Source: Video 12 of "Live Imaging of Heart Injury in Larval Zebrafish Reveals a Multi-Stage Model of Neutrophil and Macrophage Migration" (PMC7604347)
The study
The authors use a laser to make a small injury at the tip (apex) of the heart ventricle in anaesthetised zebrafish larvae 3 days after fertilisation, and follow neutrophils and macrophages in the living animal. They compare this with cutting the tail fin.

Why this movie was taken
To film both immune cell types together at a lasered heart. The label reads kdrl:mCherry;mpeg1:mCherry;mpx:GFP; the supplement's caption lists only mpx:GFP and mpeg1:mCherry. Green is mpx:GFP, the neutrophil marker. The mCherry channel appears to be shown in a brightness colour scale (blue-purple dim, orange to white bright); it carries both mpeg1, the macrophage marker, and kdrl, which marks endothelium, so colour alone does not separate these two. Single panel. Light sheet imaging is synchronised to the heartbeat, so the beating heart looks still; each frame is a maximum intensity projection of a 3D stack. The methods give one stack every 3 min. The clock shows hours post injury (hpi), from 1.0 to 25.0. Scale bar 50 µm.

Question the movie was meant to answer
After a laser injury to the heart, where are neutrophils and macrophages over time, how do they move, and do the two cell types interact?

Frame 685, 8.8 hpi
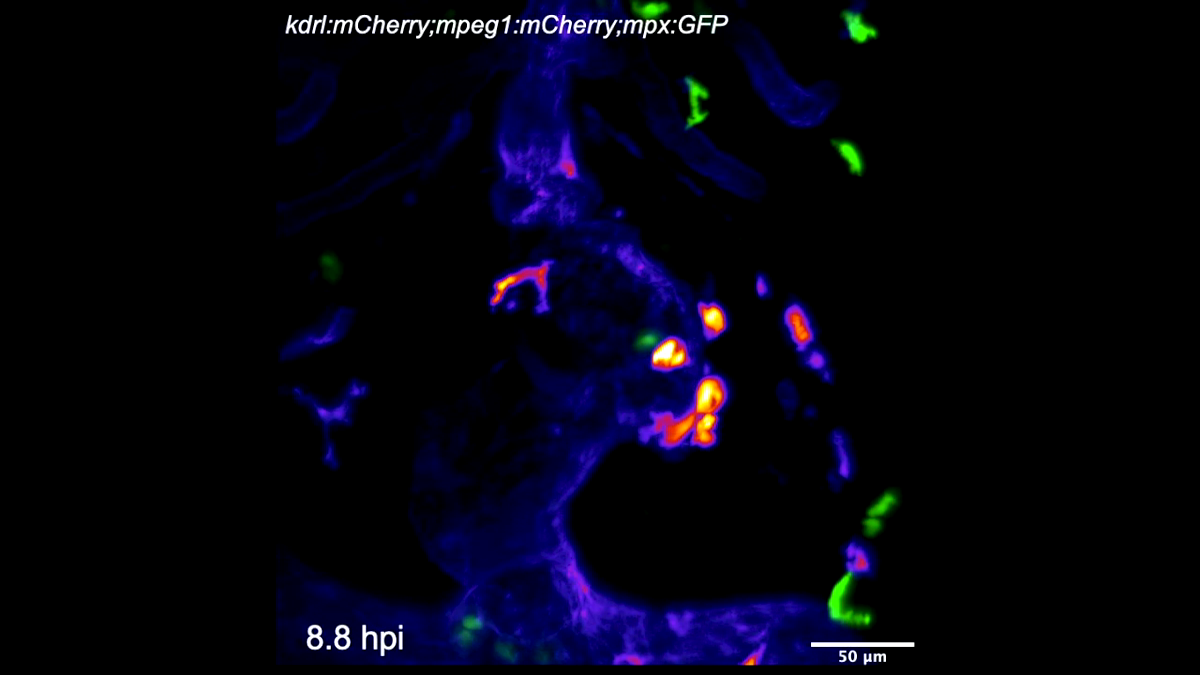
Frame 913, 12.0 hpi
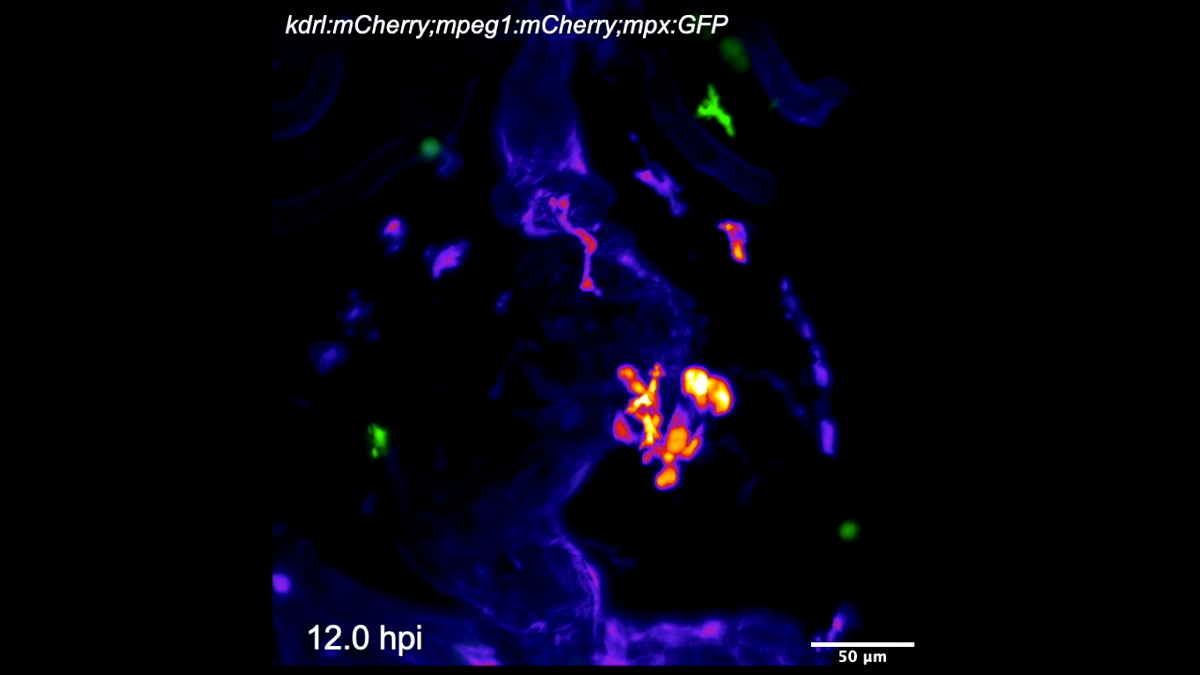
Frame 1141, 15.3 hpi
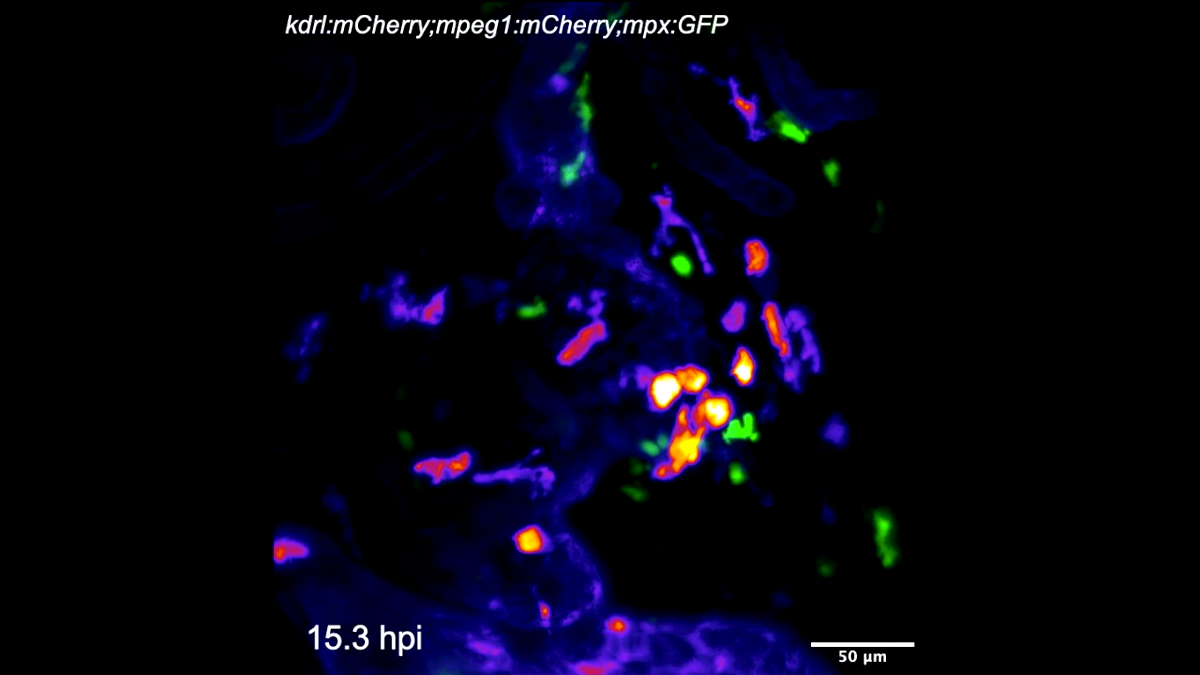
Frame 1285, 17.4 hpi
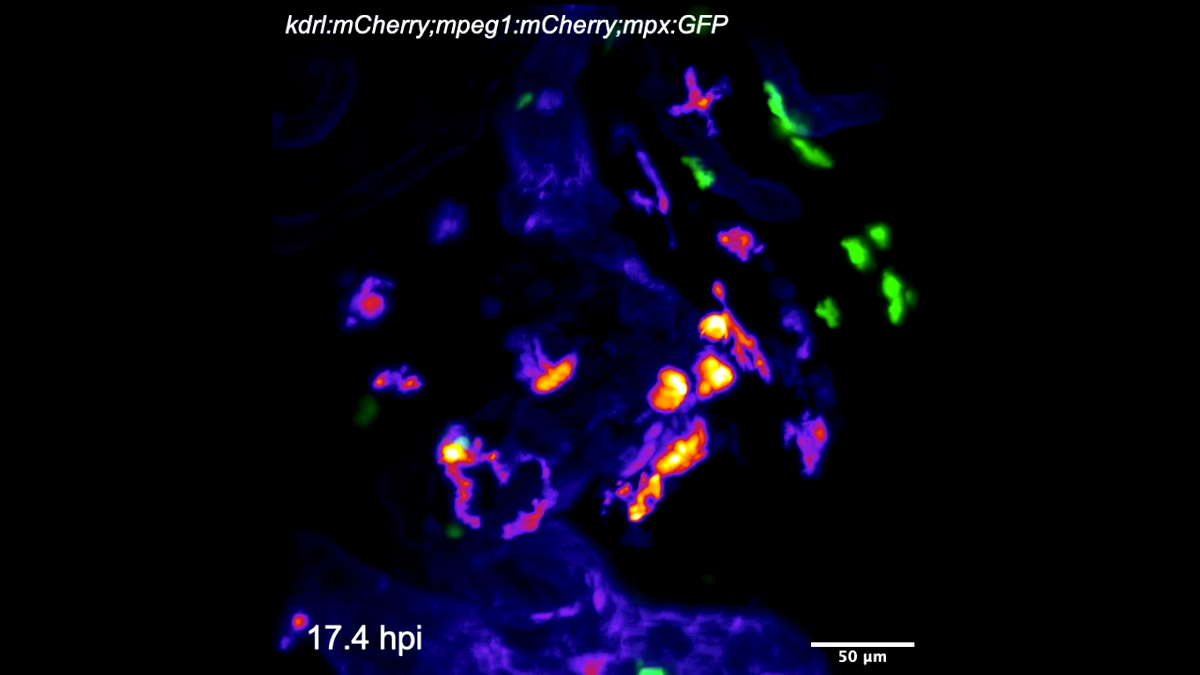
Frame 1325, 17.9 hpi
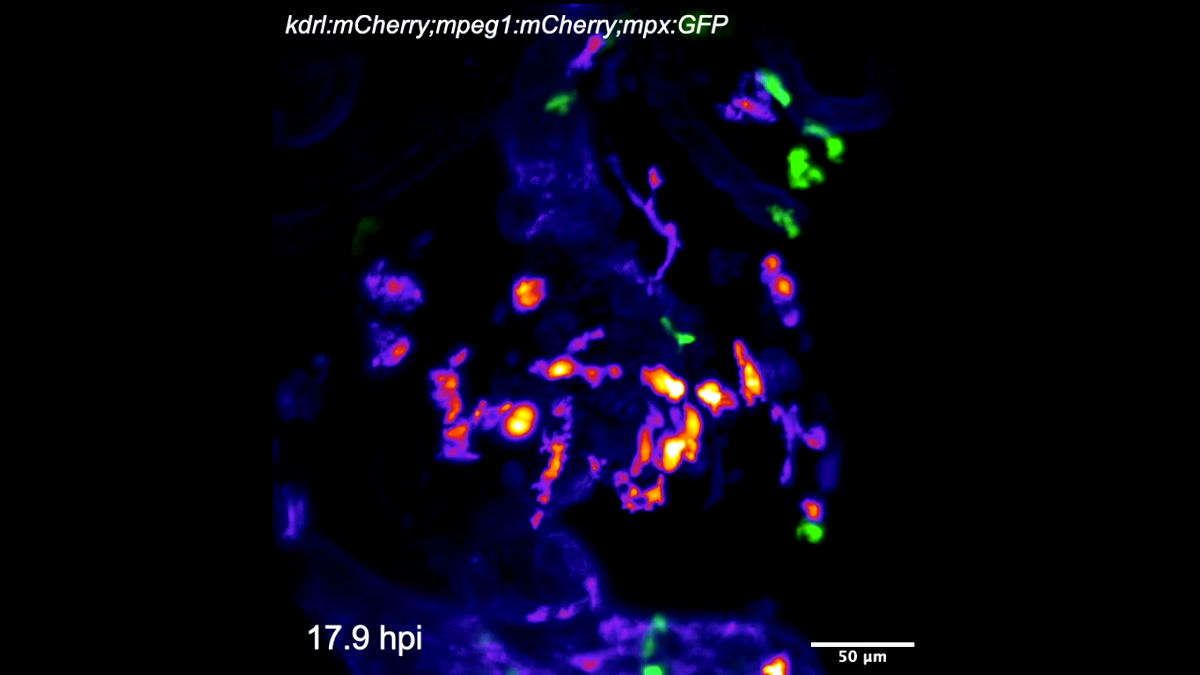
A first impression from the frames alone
Neutrophils nearly disappear from the apex while the macrophage cluster builds, then return in a late spell. Seen: neutrophil signal near the apex falls to about 4% of stacks between 8.5 and 13.6 hpi, while the cluster forms and stays packed. It then rises to about 70% between 13.6 and 16.3 hpi, and the cluster is looser at 14.8-15.3 hpi. Neutrophils remain in the surrounding tissue during the lull, so supply is not absent. Established: in other tissues, resident macrophages can cloak small lesions and limit neutrophil gathering. Inference: a packed cluster may screen the wound physically or chemically, and loosening may uncover it. Against this, the late spell begins at about 13.6 hpi, before the cluster is clearly loose, and much of it is beaded signal that fluid may have carried.

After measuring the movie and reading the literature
Neutrophil lull at heart wound, cause untested
In one injured fish heart, neutrophils were seen near the wound in 18 of 90 image stacks from 8.5 to 13.6 hours and 41 of 47 stacks in the next 2.7 hours, but about half of those later stacks show scattered signal that looks like cells swept by fluid, and nothing here shows that macrophages caused the gap.

The screening idea cannot be tested properly here: no film combines both labels in another larva at this stage, macrophages were not removed, and 3D stacks are unavailable. What follows describes one larva.

After laser injury, macrophages gather at the ventricular apex while neutrophils visit briefly. Neutrophil signal was present at and beneath the apex in 18 of 90 stacks from 8.5 to 13.6 hpi and in 41 of 47 from 13.6 to 16.3 hpi; close to macrophages, 3 of 90 and 28 of 47. The contrast survives a fivefold change of size threshold. Bright macrophages hiding green do not explain it: artificial neutrophils were found at least 94% of the time in the lull, though only 42 of 57 when centred on macrophages. The lull is not empty: a crawling neutrophil touches a macrophage process at about 10.8 hpi. The apex is emptier still at 22.5-25 hpi, 3 of 44 stacks.

The return is mixed. Twenty of the 41 occupied late stacks hold three or more blobs, and these carry 74% of the green area. Many are bead arcs below the ventricle that change completely between stacks. I infer unattached cells caught in successive heartbeat-gated planes; the paper describes neutrophils driven round the heart by each beat. Other late cells are irregular and lie at the cluster edge, so the spell is not only fluid-borne.

Evidence on screening is divided but mostly unfavourable. For it, occupancy falls from 57% to 7% as the cluster grows, and cluster solidity drops from 0.55 to 0.38 at 13.6 hpi, when neutrophils return. Against it, solidity is already 0.42 at 11-12 hpi without a return, the loosest late cluster accompanies few neutrophils, and neither area nor solidity relates to occupancy overall. A lagged solidity test was not run. In Video 10, the one other testable larva, the apex region is occupied in all 204 decoded frames from 8.5 to 13.3 hpi; its macrophages are unlabelled, so it speaks to the lull's generality only.

The paper samples counts at 2, 6, 24 and 48 hpi, and I found no such lull in the passages read. Its Fig. 6H, captioned 10 hpi, resembles this film at 16.0 hpi, by eye.

I conclude that the lull and return are seen in this larva, their cause is untested, and irregular traffic with a partly fluid-borne burst is the likeliest account.

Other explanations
1. Macrophage cluster screens the wound and loosening uncovers it (about 10%). For: neutrophils drop as the cluster grows at 8.5-10 hpi, and solidity and area fall at 13.6 hpi when they return, earlier than the 14.8 hpi loosening the reader gave. Against: solidity is equally low at 11-12 hpi without a return and lowest at 17.5-19 and 23-25 hpi; no overall correlation; a neutrophil contacts a cluster process in the lull. One coincidence in one larva; direction also unknown, since arriving neutrophils or fluid flow could loosen the cluster.
2. Ordinary post-peak resolution plus a chance later visit (about 15%). For: mean neutrophils on the ventricle fall from about 3 at 6 hpi to about 1 at 24 hpi (Fig. 2C). Against: does not predict the burst.
3. A true second recruitment wave (about 7%). For: green elsewhere rises. Against: no lasting accumulation follows; not testable in another larva.
4. Lull made by display occlusion or field change (about 3%). For: detection over bright macrophages is only about 74%. Against: 94-100% detection overall and neutrophils visible elsewhere.

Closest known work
PMC7604347 (opened, nearest): same movie; early neutrophil peak and decline, longer macrophage residence, neutrophils carried round the heart. Left as new: only the description of a low interval and a burst at 13.6-16.3 hpi in this one larva.
PMC6858381 (opened, passages): same gating and laser injury, stacks every 180 s over about 24 h, neutrophils retained at the wound and immune cells returning to pericardium. No lull or screening in the passages read.
PMC8601713 (opened, passages): same injury; peak at 6 hpi, mostly resolved by 24 hpi by reverse migration. No macrophage screening in the passages read.
Uderhardt 2019 (Cell; not found for opening, title cited in PMC8648768, itself seen only in search): resident macrophages cloak microlesions to prevent neutrophil-driven damage. Different tissue and lesion size (recalled).
PMC5498136 and PMC10411971 (search abstracts only): delayed macrophages impair neutrophil clearance in zebrafish hearts; clearance, not screening.

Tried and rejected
Occlusion as the whole cause of the lull: rejected by synthetic insertion, though detection over bright macrophages is incomplete. Cluster area (lags to 2 h) and solidity (zero lag only) as predictors: no overall relation, but a coincident solidity drop at 13.6 hpi goes the other way. Generality: Video 10 stays occupied; its macrophages are unlabelled, so it tests the lull and not the macrophage link. Fig. 6H as evidence against the lull: withdrawn. Limits: blob number is not cell number; multi-blob is not proof of fluid transport; persistence means within about 15 µm and can be chance; bright mCherry may include kdrl; no z information.

